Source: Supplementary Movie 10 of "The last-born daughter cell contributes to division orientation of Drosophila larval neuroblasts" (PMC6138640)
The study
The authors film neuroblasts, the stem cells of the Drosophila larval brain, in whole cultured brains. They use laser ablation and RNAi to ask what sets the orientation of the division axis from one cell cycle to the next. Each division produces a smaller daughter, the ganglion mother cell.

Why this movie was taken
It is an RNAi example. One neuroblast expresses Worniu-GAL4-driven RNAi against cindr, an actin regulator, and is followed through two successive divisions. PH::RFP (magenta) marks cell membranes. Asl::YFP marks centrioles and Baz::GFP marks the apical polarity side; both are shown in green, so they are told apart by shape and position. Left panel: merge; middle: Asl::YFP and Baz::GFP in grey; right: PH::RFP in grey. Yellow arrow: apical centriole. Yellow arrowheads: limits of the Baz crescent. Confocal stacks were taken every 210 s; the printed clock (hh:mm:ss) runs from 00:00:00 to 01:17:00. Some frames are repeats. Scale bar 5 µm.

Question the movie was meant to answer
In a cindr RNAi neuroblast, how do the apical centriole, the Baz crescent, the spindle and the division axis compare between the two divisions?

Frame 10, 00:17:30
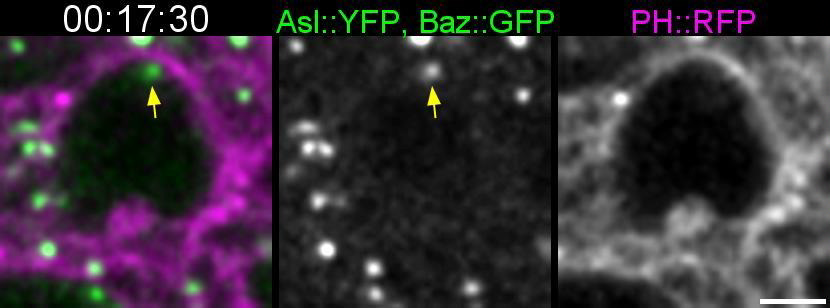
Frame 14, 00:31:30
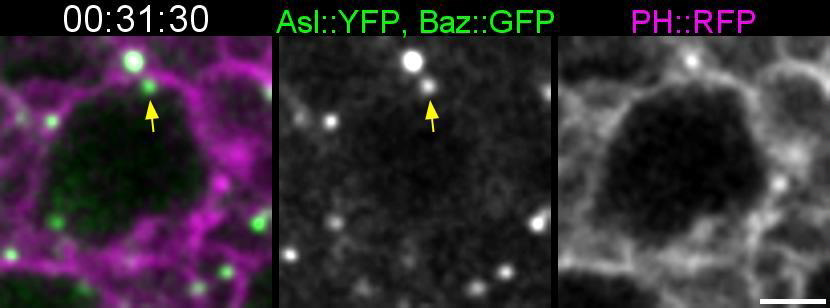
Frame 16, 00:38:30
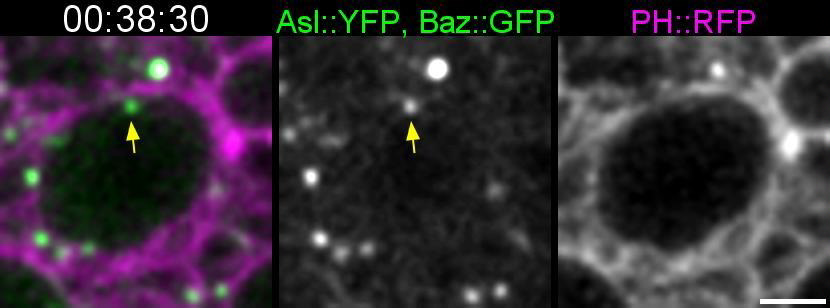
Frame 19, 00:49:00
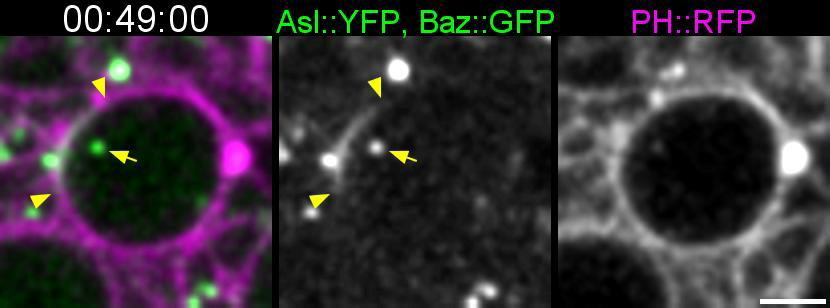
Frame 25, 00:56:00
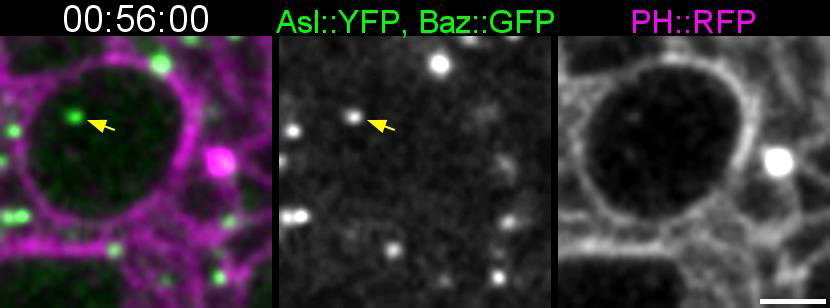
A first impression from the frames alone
Centrosome memory and Baz memory separate: centrosomes start near the old axis, then swing to the new Baz site. Seen: at 00:45:30 the arrowed centriole and a nearly opposite Asl spot define a line within roughly 20 degrees of the first division axis, while the broad Baz crescent is already centred about 60 degrees away. By 00:49:00 the centriole lies beneath the Baz midpoint, so most of the turn happens in one 3.5 min interval. Established: Pins-Mud can pull spindle poles toward apical polarity. Inference: the centrosome pair keeps the old axis into prophase, but this does not set the Baz site, and the pair is then corrected to match Baz. That argues against the apical centriole being a sufficient cue in this cell.

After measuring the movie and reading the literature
Polarity mark moves first; the centrosome then follows
In one fly brain stem cell lacking cindr, the polarity patch re-formed about 60° from its old place while the centrosome was still nearer the old axis, and the centrosome then moved under the patch, a sequence the source paper already describes and draws.

Fly neuroblasts normally divide along the same line again and again. Each cycle they lose the apical Baz cap and rebuild it, while one centrosome stays apical through interphase. The first reader noticed that in this cindr RNAi cell the two memories come apart. This is one cell, one division and one decisive frame. Microtubules, Pins-Mud, depth and faster timing are untested.

The pixels support the observation. The first axis is at 90°. The arrowed centriole is at 84° and 94° as the cell rounds, 116° at 45:30, and 154° at 49:00 and 52:30. Baz is centred at 150° at 45:30 and at 158-161° afterwards. The line through the two Asl spots at 45:30 is 22° from the old axis, and the second spot lies 1.4 µm inside the cell outline. Surrounding membrane rotates by no more than 3° per interval.

Several points narrow it. The 60° is measured from the old axis; the gap from centriole to crescent centre is about 34°, and the early crescent is faint (bootstrap 120-177°). The control reaches a 26° gap by the same profile, and only 69% of bootstraps exceed that; by the authors' arrowheads the contrast is clearer, 34° against at most 14°. The turn is spread over two intervals, 22° then 38°. The basal partner cannot be followed, so the swing of a pair is inferred.

The strongest measurement is displacement. From rounding to metaphase this centriole moves 5.4-6.4 µm in the plane, against 1.5 µm in control Movie 2 and a highest control point of about 4.3 µm in the paper's plot. In the control, too, the centriole settles under the cap only late, so late centring is ordinary; its size is what is unusual.

The idea is the source paper's own. The movie description and Fig. 5b state that the centrosome keeps its place, Baz forms at an abnormal site and the spindle aligns with it. The text argues that misplaced crescents are unlikely to come from a misplaced centrosome. Supplementary Fig. 4h draws the very sequence, and 4i-j measure it in flare RNAi. The authors warn that centrioles detach in prophase and ignore that stage; the decisive frame falls in it. Rapid late realignment of the spindle to polarity is also published in PMC7433902.

The interpretation is reasonable for this cell, but not proven: the old-axis centriole alone probably did not fix the Baz site. What remains new is a set of angles and one displacement value. The finding is real and already explained in its source.

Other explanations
1. Whole neuroblast rotation inside its neighbours. The authors cannot exclude it in general. Against: the centriole and Baz are apart and then meet, rather than turning together, and surrounding membrane turns 0-3° per interval (this does not report the cell interior). About 8%.
2. Centrosome or microtubules led and Baz followed. For: at 45:30 the centriole has already moved 22° and lies inside the broad crescent; microtubules are unseen. Against: the crescent is further off-axis than the centriole. About 12%.
3. Projection: different z planes exaggerate the offset. The printed deviation of 53° (Fig. 5b) supports the overall turn, but the 34° gap at 45:30 could change. About 10% that this removes the split (overlaps with the others).
4. Ordinary prophase detachment makes the centriole position at 45:30 uninformative; the authors exclude that stage for this reason. True of that frame, but the rounding position is still 55-75° from the final crescent. It explains the timing, not the split.
5. The second spot belongs to a neighbour: about 15%; weakens only the 'pair' claim.

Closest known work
Nearest: PMC6138640 (source, opened): same cell and same conclusion; all that is left as new is interval-by-interval angles and a displacement value for one cindr cell.
PMC7433902 (opened in passages): neuroblasts with perturbed centriole asymmetry misorient the early spindle, then rotate it in about 3-6 min (for example 00:42-00:45) to realign with the apical-basal axis. Same late correction and time scale; differs in that the centrosomes, not Baz, are displaced.
PMC6524966 (opened, word search only): live Par recruitment in neuroblasts; a search for 'centrosome' and 'microtubule' returned only references.
PMC8641948 and PMC8174105 (not opened, abstract openings only): actomyosin and membrane dynamics of the polarity cycle; centrosome position not mentioned there.

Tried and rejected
A first cortical profile stopped on a missing file and was redone. Baz-like signal at 140-180° at 42:00 (mean 152°, bootstrap 103-211°) was not used as an earlier onset: neighbouring puncta lie in that sector, and 38:30 and 31:30 give similar means (150°, 148°) at lower coherence. Registration across 38:30-52:30 in one step failed (correlation 0.11); adjacent pairs worked (0.52-0.81). Following the second Asl spot past 45:30 was inconclusive. In the control, frames 1 and 6 are one image, and telophase Baz values were not used.

